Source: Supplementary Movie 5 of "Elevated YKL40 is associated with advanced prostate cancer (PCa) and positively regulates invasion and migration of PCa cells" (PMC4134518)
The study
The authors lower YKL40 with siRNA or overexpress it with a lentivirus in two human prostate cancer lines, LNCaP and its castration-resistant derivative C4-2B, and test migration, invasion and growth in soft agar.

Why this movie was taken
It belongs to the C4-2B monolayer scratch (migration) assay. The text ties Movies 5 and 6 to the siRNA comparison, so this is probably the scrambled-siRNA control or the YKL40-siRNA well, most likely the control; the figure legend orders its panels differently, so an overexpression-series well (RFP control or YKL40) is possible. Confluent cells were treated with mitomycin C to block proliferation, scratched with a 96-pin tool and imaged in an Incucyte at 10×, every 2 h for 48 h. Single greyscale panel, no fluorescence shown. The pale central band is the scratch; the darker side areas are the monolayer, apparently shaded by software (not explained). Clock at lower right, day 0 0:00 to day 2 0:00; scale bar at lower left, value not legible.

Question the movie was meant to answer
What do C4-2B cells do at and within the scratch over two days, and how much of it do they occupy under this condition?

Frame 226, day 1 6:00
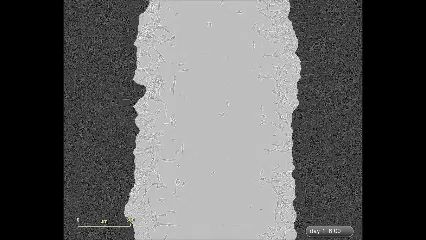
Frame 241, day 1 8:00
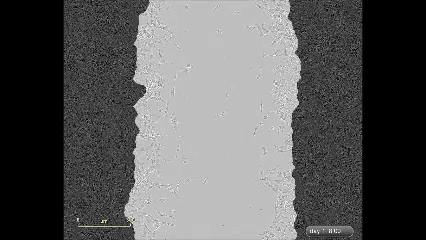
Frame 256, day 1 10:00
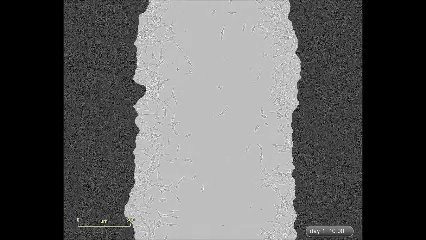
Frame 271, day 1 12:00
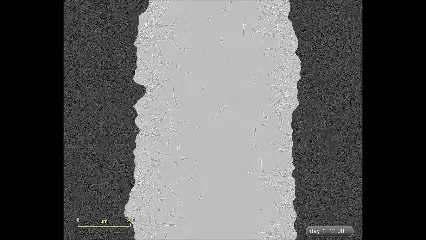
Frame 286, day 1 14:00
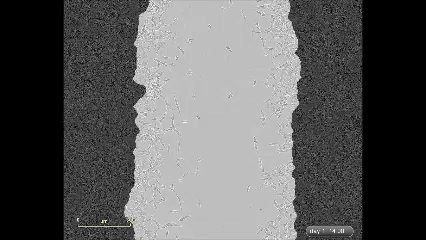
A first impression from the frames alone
Isolated C4-2B cells line up along the scratch at a similar distance from both margins, near where the connected fronts end. Seen: from about day 1 6:00 slender isolated bodies in both strips lie mostly along the scratch rather than across it. The final typical fronts (about 29% and 23% of the gap width) end close to these strips. The earlier notes recorded the alignment but not its near-mirrored position. Inference: one structural cause could explain the turning, the front slowdown and the sparse centre, for example a boundary in the remaining matrix or a groove left by the pin (contact guidance or haptotaxis). Alternatively, cells that lose neighbours behind them simply lose their inward bias at the distance where detachment is common. Some lone cells cross the midline, so any boundary would bias cells and not block them.

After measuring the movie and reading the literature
Stray cells line up along scratch, unevenly
In one scratch test, most of the few prostate cancer cells that broke away near the right edge (12 of 16) lay more along the scratch than across it, while near the left edge only a narrow band did; what turned them is untested.

When a sheet of C4-2B cells advances into a scratch, some cells break free. The first reader saw these lone cells lie along the scratch in two near-mirrored strips, and suspected a mark in the surface. No test available here can show such a mark: the plastic and coating were not imaged. Only arrangement and movement can be judged.

The right strip is real in this movie, on few cells. From 24 h, 12 of 16 tracked lone cells near the right margin lie more along the scratch than across it (mean S 0.37, p = 0.018). They also travel along it, in 77% of 35 steps. Their paths build a thin streak, and the right front's leading tips stay near it from about 20 h. Randomly placed bars under the same counting rule show almost no alignment. An all-texture measure does not add independent proof, because similar values appear in other wells.

The left strip is not confirmed as a strip: 15 of 36 tracked cells are positive, and bodies a little further in lie across the scratch. A search for one narrow line does find a band at x = 177 (15 of 34 tracks, p = 0.001). It lies about 26% of the gap in, against 23% on the right, so mirroring is suggested. Tests of position alone do not survive correction for nine searches, both lines fall near compression-block edges, and the left front passes its line.

Elsewhere the pattern changes. Of five other wells, Movie 6 has one line at a different depth; Movie 7 and two LNCaP wells show none; Movie 8 has too few lone cells. A universal distance at which cells lose direction would predict the same strips everywhere. Accidental pin marks would not, so I favour them, at about 40%. That is inference: no groove is visible, early debris favours 1 of 3 lines, and at least one cell crosses the right line freely. Chance clustering of a few persistent cells is nearly as likely, about 35%. The idea that one structure also explains the slowing front and sparse centre is not supported, since Movie 7's fronts slow without a line.

Figure 6 shows this well is the RFP control, not an siRNA well. The passages read in the paper say nothing of alignment. Grooves parallel to scratches have been measured, and judged no impediment to closure (PMC6718675). This is at most a new case of a known kind. Profiling the plastic after pinning, or using insert-made gaps, would settle it.

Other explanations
1. Chance clustering of a few slow, persistent cells, helped by searching many lines: about 35%. For: 9-15 tracks per line, broken tracks may count one cell twice, position tests fail correction, left strip average near zero, nothing in Movie 7. Against: on the right, orientation and movement agree, and rotation nulls give 0.001-0.004.

2. Loss of neighbours removes the inward bias at the usual detachment distance (the first reader's alternative): about 15%. For: lines lie near the front edges. Against: predicts random, not along-scratch, orientation; Movies 6 and 7 show no such alignment at the same relative depth after 30 h (S -0.49 to 0.21 at 18-28%). The deciding test, orientation against time since detachment and position, was not run.

3. Edge behaviour: a cell lies along the front because neighbours hold or repel it, or links two front tips: about 7%. For: right-hand cells sit just off the front. Against: not seen at Movie 7's fronts; geometry alone gives S of 0.03.

4. Compression block edges: about 3% as the whole cause; may exaggerate line positions. For: 176 and 256 are multiples of 16. Against: bodies are resolved and move, the right streak crosses a block edge, the Movie 6 line is off the block grid.

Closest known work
Nearest opened: PMC6718675 (passages). Atomic force microscopy shows grooves parallel to the scratch, relief 160 nm (pipette tip) and 250 nm (magnetic) against 40 nm unscratched. Same: a physical basis for guidance along a scratch. Differs: it judges the relief no impediment to closure, and the passages read report no cell alignment. Left as new: only that some lone cells in a pin scratch share lines along it.
PMC521074 (passages opened): pin-array scratch assay; nothing on alignment in the passages read.
PMC12731330 (opening only): lists matrix damage as a limit of scratch assays.
PMC3176770 (opening only): Schwann cells move along engineered microgrooves.
PMC8007516 (opening only): glioblastoma protrusions favour strain-made grooves.
PMC10709656 (opening only): fibroblast contact guidance by ridge and groove size.
Eight searches of titles and abstracts found no report of lone cells on lines inside a pin scratch.

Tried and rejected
Selection bias from counting only unattached bodies: null S of 0.01-0.03 in Movie 5, rejected. Drift: a static speck keeps its place (x = 260, y = 209, 2 to 40 h). Pure codec artefact: unlikely. Specks as visible pin marks: supported on 1 of 3 lines. An alignment rule common to all wells: rejected. Structure tensor as independent proof: withdrawn, because similar values occur in Movies 6 and 7. First segmentation script gave no output and was rewritten. Not done: detector test on synthetic bars, orientation against time since detachment. Not possible here: surface profile, insert-made gaps.

